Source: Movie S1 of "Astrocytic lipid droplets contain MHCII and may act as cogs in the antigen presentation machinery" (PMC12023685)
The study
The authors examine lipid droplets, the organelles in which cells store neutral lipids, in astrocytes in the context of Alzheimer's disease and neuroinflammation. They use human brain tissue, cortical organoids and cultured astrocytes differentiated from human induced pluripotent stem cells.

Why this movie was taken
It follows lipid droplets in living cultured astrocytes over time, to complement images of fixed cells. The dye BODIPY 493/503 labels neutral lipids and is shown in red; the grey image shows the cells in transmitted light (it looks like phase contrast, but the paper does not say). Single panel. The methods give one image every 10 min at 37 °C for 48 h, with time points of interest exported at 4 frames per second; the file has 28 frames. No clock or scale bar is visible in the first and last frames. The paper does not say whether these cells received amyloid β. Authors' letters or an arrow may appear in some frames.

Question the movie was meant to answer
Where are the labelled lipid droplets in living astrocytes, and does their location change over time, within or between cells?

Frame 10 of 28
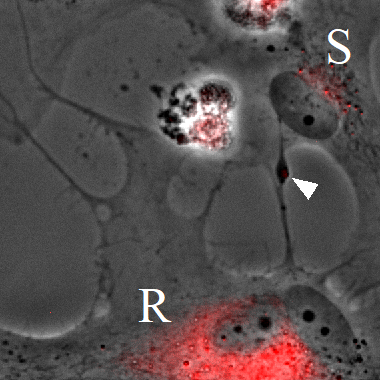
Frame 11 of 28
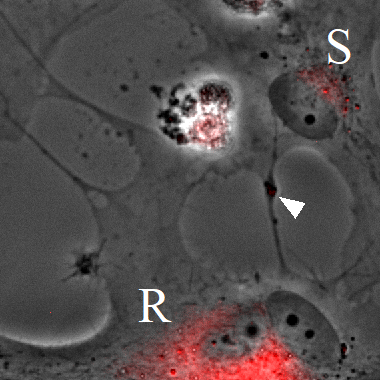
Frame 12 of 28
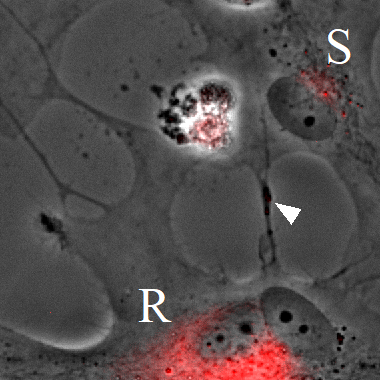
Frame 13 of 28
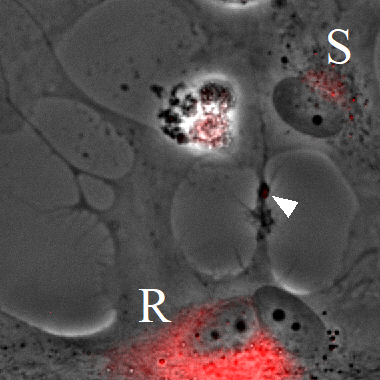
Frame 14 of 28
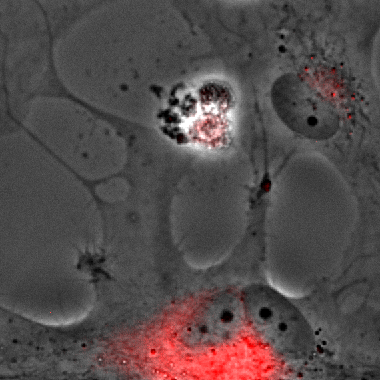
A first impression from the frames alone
The strand may not belong to S: it runs past S's nucleus and ends beside the central rounded body. Seen: from frame 9 the strand continues above the cargo along the side of S's nucleus. By frame 15 it lies clearly apart from the nucleus, and from frames 16-18 its upper end sits at the edge of the central rounded body's halo. In frames 18-28 it forms the bridge between two gaps that meets the sheet there. Inference: the strand may be a process of a third cell, or a retraction thread of R crossing under or over S, so 'sender' would be the wrong name for S. The early overlap of strand and nuclear tip (frames 4-8) could be projection. This changes how the movie bears on transfer between cells, because the cargo would already be inside a process of R or of a third cell.

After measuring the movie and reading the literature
Fat-carrying thread may only cross its supposed sender
In the one movie offered as an astrocyte sending fat droplets to another through a thin tube, the tube runs past the supposed sender's nucleus and slides away from it, so which cell it belongs to is not established.

Who owns the strand cannot be tested in this movie: there is no membrane label, no depth and no uncropped field. What follows concerns one strand in one movie.

The movie is presented as a sender astrocyte, S, packing lipid droplets and passing them through a tunnelling nanotube to a recipient, R. The first reader saw that the strand runs past S's nucleus, and this is correct. From frames 9-10 a thin dark line continues above the cargo bulge along the left edge of S's nucleus. It then comes away: 8 px from the nuclear edge in frame 12, 20 px in frame 15. Over frames 5-15 bulge and nucleolus shift about 49 px relative to each other. In frames 16-18 the upper end lies at the rounded body's halo and moves down, judged partly by eye. The fixed rounded body moves no more than 0.35 px, so this is not drift. Automatic tracing exceeded the control level in 8 of 12 frames and was short or failed in 4. That the strand persists as the bridge is supported only to about frame 22.

The opening frames offer a hint. A dark patch overlaps the inside of S's nucleus in frames 2 and 3 and in none of the other 12 frames tested. It lies between a mass beside the upper end of the nucleus in frame 1 and the bulge below the tip in frame 4. This suggests the bulge travelled past the nucleus. But the patch shrinks to a third in frame 3, a second frame-3 patch is no better than rim misfit, and dark masses are common enough that linking them is uncertain. The mass also begins beside S's own droplets, so passage within S is not excluded.

The dye does not decide. Red rises 10- to 21-fold in S, R and the rounded body together between frames 4 and 5, so the bulge's first label there does not show packing. Arrival in R is not seen either, because R's nuclei and then the bulge leave the crop.

Fig. 3b begins at frame 6, and its later panels show the strand beside S's nucleus without comment. The passages read name no other owner. That nanotubes can resemble retraction fibres is in print; only the doubt about this sender is new.

I judge "not rooted in S" at about 55%, S's own process at about 40%. R and a third cell cannot be separated. This weakens the movie as evidence for transfer from S, and leaves the paper's donor-acceptor experiments untouched.

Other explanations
1. S's own process, the authors' reading (about 40%). For: the bulge abuts S's nuclear tip in frames 4-8; the mass starts beside S's droplets; S's unmarked lamella could hold the whole strand, with organelles passing the nucleus inside S. Against: the strand slides off the tip and its visible upper end is not at the nucleus. This rival survives all tests run. 
2. The frame 1-3 mass is an unrelated surface ruffle (about 35% for this step alone; compatible with either owner). For: ragged dark masses are common, linking is weak, and the area dips in frame 3. Against: four successive positions all step downward toward where the bulge emerges. 
3. Halo, drift or label artefact making a false strand (under 5%). Against: no drift; long traces in 8 of 12 frames; the authors' own snapshots show it. 
4. The strand belongs to the rounded body (about 5%, one form of third cell). The halo hides any attachment.

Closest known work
Nearest: PMC4476149 (passages opened): lipid droplets in endothelial nanotubes, moving both ways; it states that some TNTs strongly resemble retraction fibres and cannot be clearly distinguished. Same cargo and same ambiguity; different cells, and no wrongly named donor in the passages read. 
PMC5719970 (passages opened): human astrocytes, same time-lapse instrument and same kind of claim for alpha-synuclein; no passage read raises a thread crossing a presumed donor. 
PMC5180355 (not opened, abstract): filopodia and TNTs differ in regulation. 
PMC7174938 (not opened, abstract): TNT study is hard for lack of a specific marker. 
Left as new: only that, in this movie, the named sender is not shown to own the strand.

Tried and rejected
The frame-3 lower-tip patch was dropped as evidence: rim misfit gives the same signal in frames 11-12. Linking dark masses by nearest neighbour does not discriminate here: 59 of 90 objects have a neighbour. The auto-trace is short or fails in frames 9, 16, 17 and 19, so tip positions in 15-18 are by eye. BODIPY could not trace the cargo's origin, because frames 1-4 are far dimmer everywhere. Dragging of the bulge by R was not settled: both move down in 17-19 but R leaves the crop. The left-hand bulb and eight ragged masses have no red at this display.

